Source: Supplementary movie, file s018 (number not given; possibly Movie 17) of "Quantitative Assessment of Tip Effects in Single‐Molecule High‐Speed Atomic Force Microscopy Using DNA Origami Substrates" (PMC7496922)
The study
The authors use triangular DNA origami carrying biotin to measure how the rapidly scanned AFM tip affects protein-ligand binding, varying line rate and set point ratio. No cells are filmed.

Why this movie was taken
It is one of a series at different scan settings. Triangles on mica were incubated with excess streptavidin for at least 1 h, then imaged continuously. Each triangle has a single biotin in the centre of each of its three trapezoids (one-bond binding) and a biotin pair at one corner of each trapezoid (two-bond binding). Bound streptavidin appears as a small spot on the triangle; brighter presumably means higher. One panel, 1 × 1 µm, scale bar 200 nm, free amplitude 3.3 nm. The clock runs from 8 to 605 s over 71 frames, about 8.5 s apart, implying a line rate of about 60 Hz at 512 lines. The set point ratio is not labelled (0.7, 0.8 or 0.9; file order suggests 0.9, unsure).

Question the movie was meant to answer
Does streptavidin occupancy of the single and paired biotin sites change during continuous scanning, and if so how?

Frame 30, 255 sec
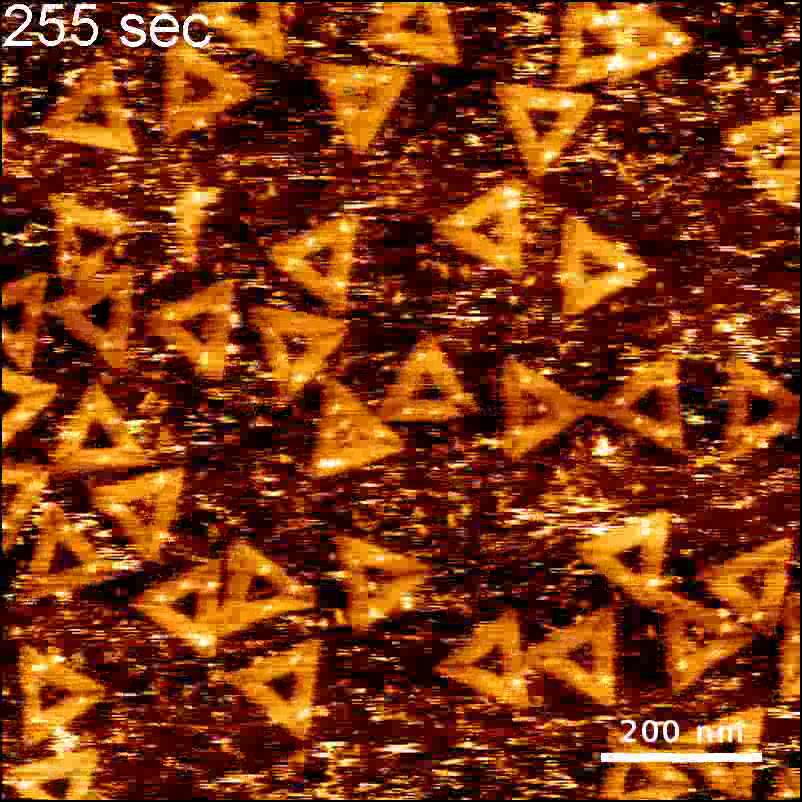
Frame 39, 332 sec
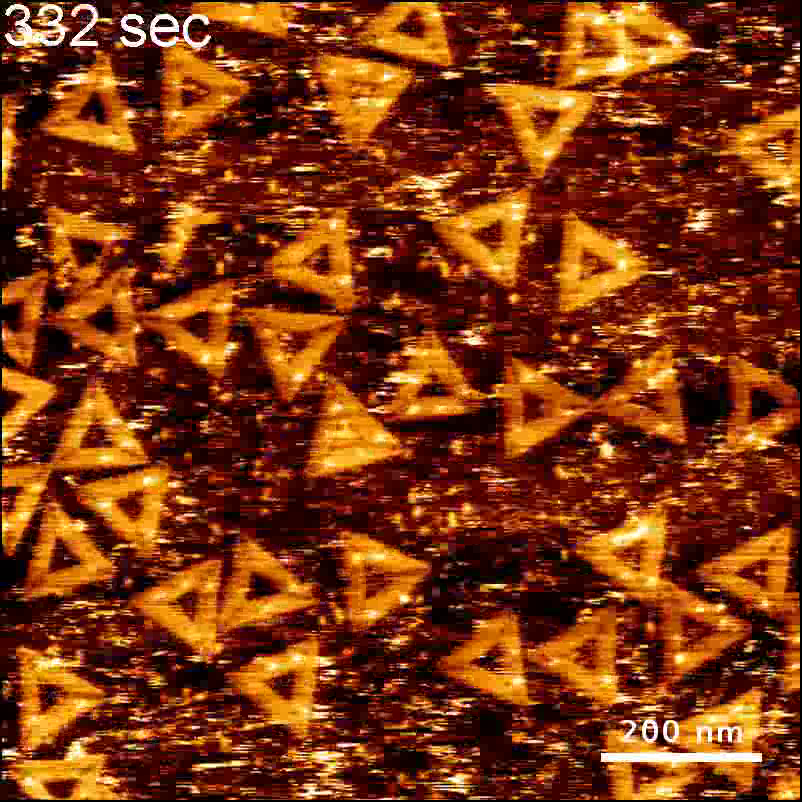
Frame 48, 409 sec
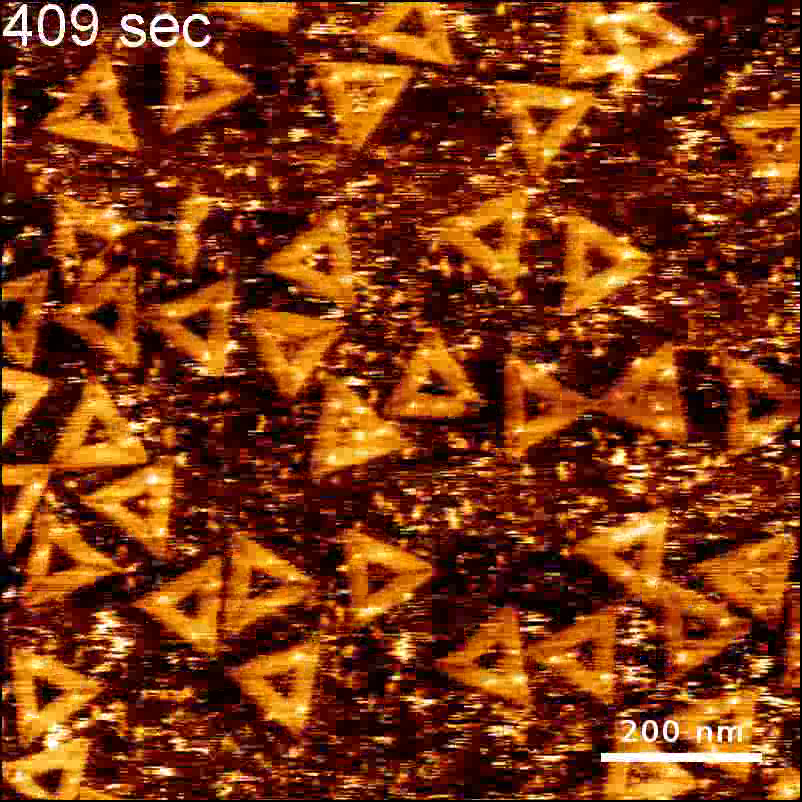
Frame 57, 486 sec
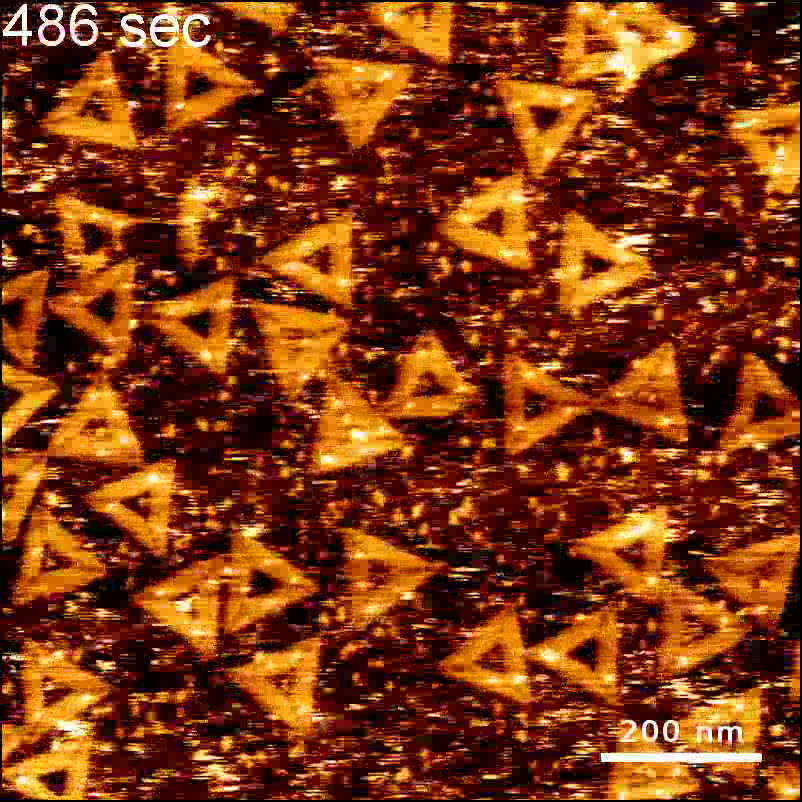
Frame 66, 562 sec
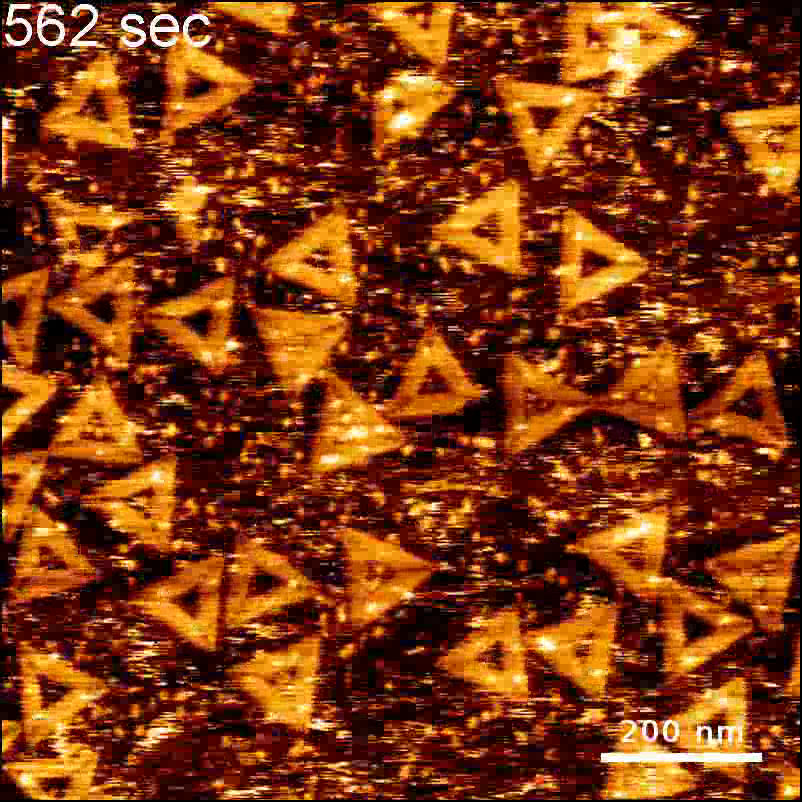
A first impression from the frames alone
Fixed compact dots accumulate on mica during continuous scanning. Seen: early mica shows mostly streaks; later, compact dots keep their positions between scans. The earlier notes count about 5 around 60 s, 30 at 255 s, 50 at 332 s, 80 at 486 s and over 100 near the end. Inference: mobile streptavidin becomes immobilised, perhaps pressed down by the tip, or protein freed from origami sticks. This would alter the rebinding supply during the measurement. The companion movies scanned more slowly ended with fewer dots, but with one movie per rate and unknown set points.

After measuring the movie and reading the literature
Fixed dots build up during fast AFM scanning
In four of eight movies, the ones with the fastest scanning at the two lower set points, small fixed particles (possibly streptavidin, not identified) build up on the bare mica over ten minutes, but whether the scanning tip causes this was not tested.

Two things are untested and come first. No movie shows unscanned mica or a streptavidin-free sample, and each setting was filmed once. The cause and identity of the dots are therefore inferred.

The observation itself is solid. In the drift-corrected median of five scans, moving streaks cancel and fixed dots remain. In the main movie they rise from 8-16 per um2 of mica in the first 150 s to 191 at the end, against 1-10 for a shifted-frame null. In a held-out test, 99 % of 80 late dots were re-found in interleaved frames, but only 5 % were present at the start, like random sites. Since similar synthetic dots are detectable in early frames, the dots are newly arrived and not merely revealed. Most then stay (86-96 % from frame 36; 69-77 % for the first 13).

The movie is the 60 Hz, set point ratio 0.7 series of Fig S1, not 0.9. Of eight movies, four show a clear net rise at the more sensitive threshold: 60 and 70 Hz at set points 0.7 and 0.8 (80-197 per um2). The other four, 40-50 Hz at 0.7 and 60-70 Hz at 0.9, rise by only 2-19. The separation is complete (p = 1/70), but the grouping is post hoc. Against a simple dose response, 60 Hz beats 70 Hz at 0.7 and loses at 0.8, and 60 Hz at 0.8 is weak at the stricter threshold. Small rises in three quiet movies leave room for ordinary slow adsorption.

The most economical reading is that fast scanning at greater force helps mobile protein, probably the 20 nM streptavidin in the buffer, to stick to mica. DNA fragments or tip debris remain possible, as do sample differences. Protein torn from the origami is an unlikely main source: at 50 Hz and set point 0.7 the monodentate yield also drops to about 35-40 %, yet few dots form. The nearest-to-triangle test agrees but is biased by the mask. The suggested loss of rebinding supply fails for the bulk, which holds about 1.2e13 proteins; a local effect is open. Transient signal on mica fell from 0.024 to 0.010 here, but also fell slightly or not at all elsewhere.

The paper's figures show the dots in the last 60 and 70 Hz frames of Fig S1, but no text or plot mentions them. The nearest opened paper, PMC6964798, treats streptavidin background on coated mica, not growth during scanning. What is left as new is a counted accumulation associated with scan settings: a modest methodological caution.

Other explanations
1) Ordinary time-dependent adsorption with differences between samples, mica, tip or buffer (about 25 %). For: no outside-area control, one movie per setting, small rises in quiet movies. Against: all movies last about 600 s after at least 1 h incubation, yet the rises range from 2 to 197 and sort by setting. Not excluded.
2) Other material: staple or origami fragments, tip-wear debris (about 12 %). For: no calibrated height; some triangles visibly change. Not tested.
3) Protein knocked off origami as main source (about 5 %). Against: at 50 Hz SR 0.7 monodentate yield also falls to about 35-40 %, but the dot rise is only 19/9. At 60 Hz most loss is over by about 250 s, before most dots appear. Dots are not concentrated beside triangles (88 per um2 at 0-10 nm, 206-283 at 10-40 nm, then 143 and 493 from 9 and 8 dots), but the nearest bin is biased by the mask and protein may travel.
4) Imaging change revealing old dots (about 2 %). Against: late dots are at chance level early (5 % vs 3 %) although synthetic dots of similar brightness are recovered there at 97 %.
5) Compression, drift or repeated frames (about 1 %). Identical 8-px blocks are about 2.5-3 % late in movies with and without many dots; shifted controls near 0.

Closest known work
Nearest: PMC6964798 (opened, passages): excess unbound streptavidin adsorbs non-specifically on PLL-type coated mica and is quantified as background coverage. Same: protein and background problem. Different: coated mica, no growth during scanning or scan-setting dependence in the passages read.
PMC7496922 (source, opened): tip removes bound SAv; dots visible in Fig S1 but undescribed.
PMC7883093 (opened, passages): HS-AFM of S1 spike protein adsorption on oxides at 51.2 s per frame; warns of scanning artefacts; different protein, surface and speed.
PMC12058615 (opened, passages): origami lattices with and without continuous scanning, minor tip influence; the control missing here.
PMC4324961 (opened, one introductory passage): HS-AFM of cytochrome c adsorption; nothing on tip effects in what I read.
PMC12123461 (search abstract only, not opened): peptide desorption by HS-AFM.
Left as new: the accumulation, counted, and its association with line rate and set point in 8 movies. The search covered PMC titles and abstracts only.

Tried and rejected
DoG threshold 20 gave counts at or below the shifted null; 40 and 55 were used. A drift-strip test (mica entering late as less-scanned control) was considered for 70 Hz SR 0.8, but about half of the 49 px drift came by frame 17 and too few dots were expected, so it was not run. Height identification was rejected: uncalibrated colour scale. Bulk depletion of the rebinding supply was rejected by arithmetic: 1 ml of 20 nM is about 1.2e13 proteins against a few hundred dots; a fall in the local mobile pool is not excluded. The claim that quiet movies show no rise at all was withdrawn: three of four show small net rises at threshold 40. Few fixed dots in quiet movies are also poorly re-found (12-50 %, N 7-12). The 10 Hz movie (other19) was only viewed. One script failed on import.

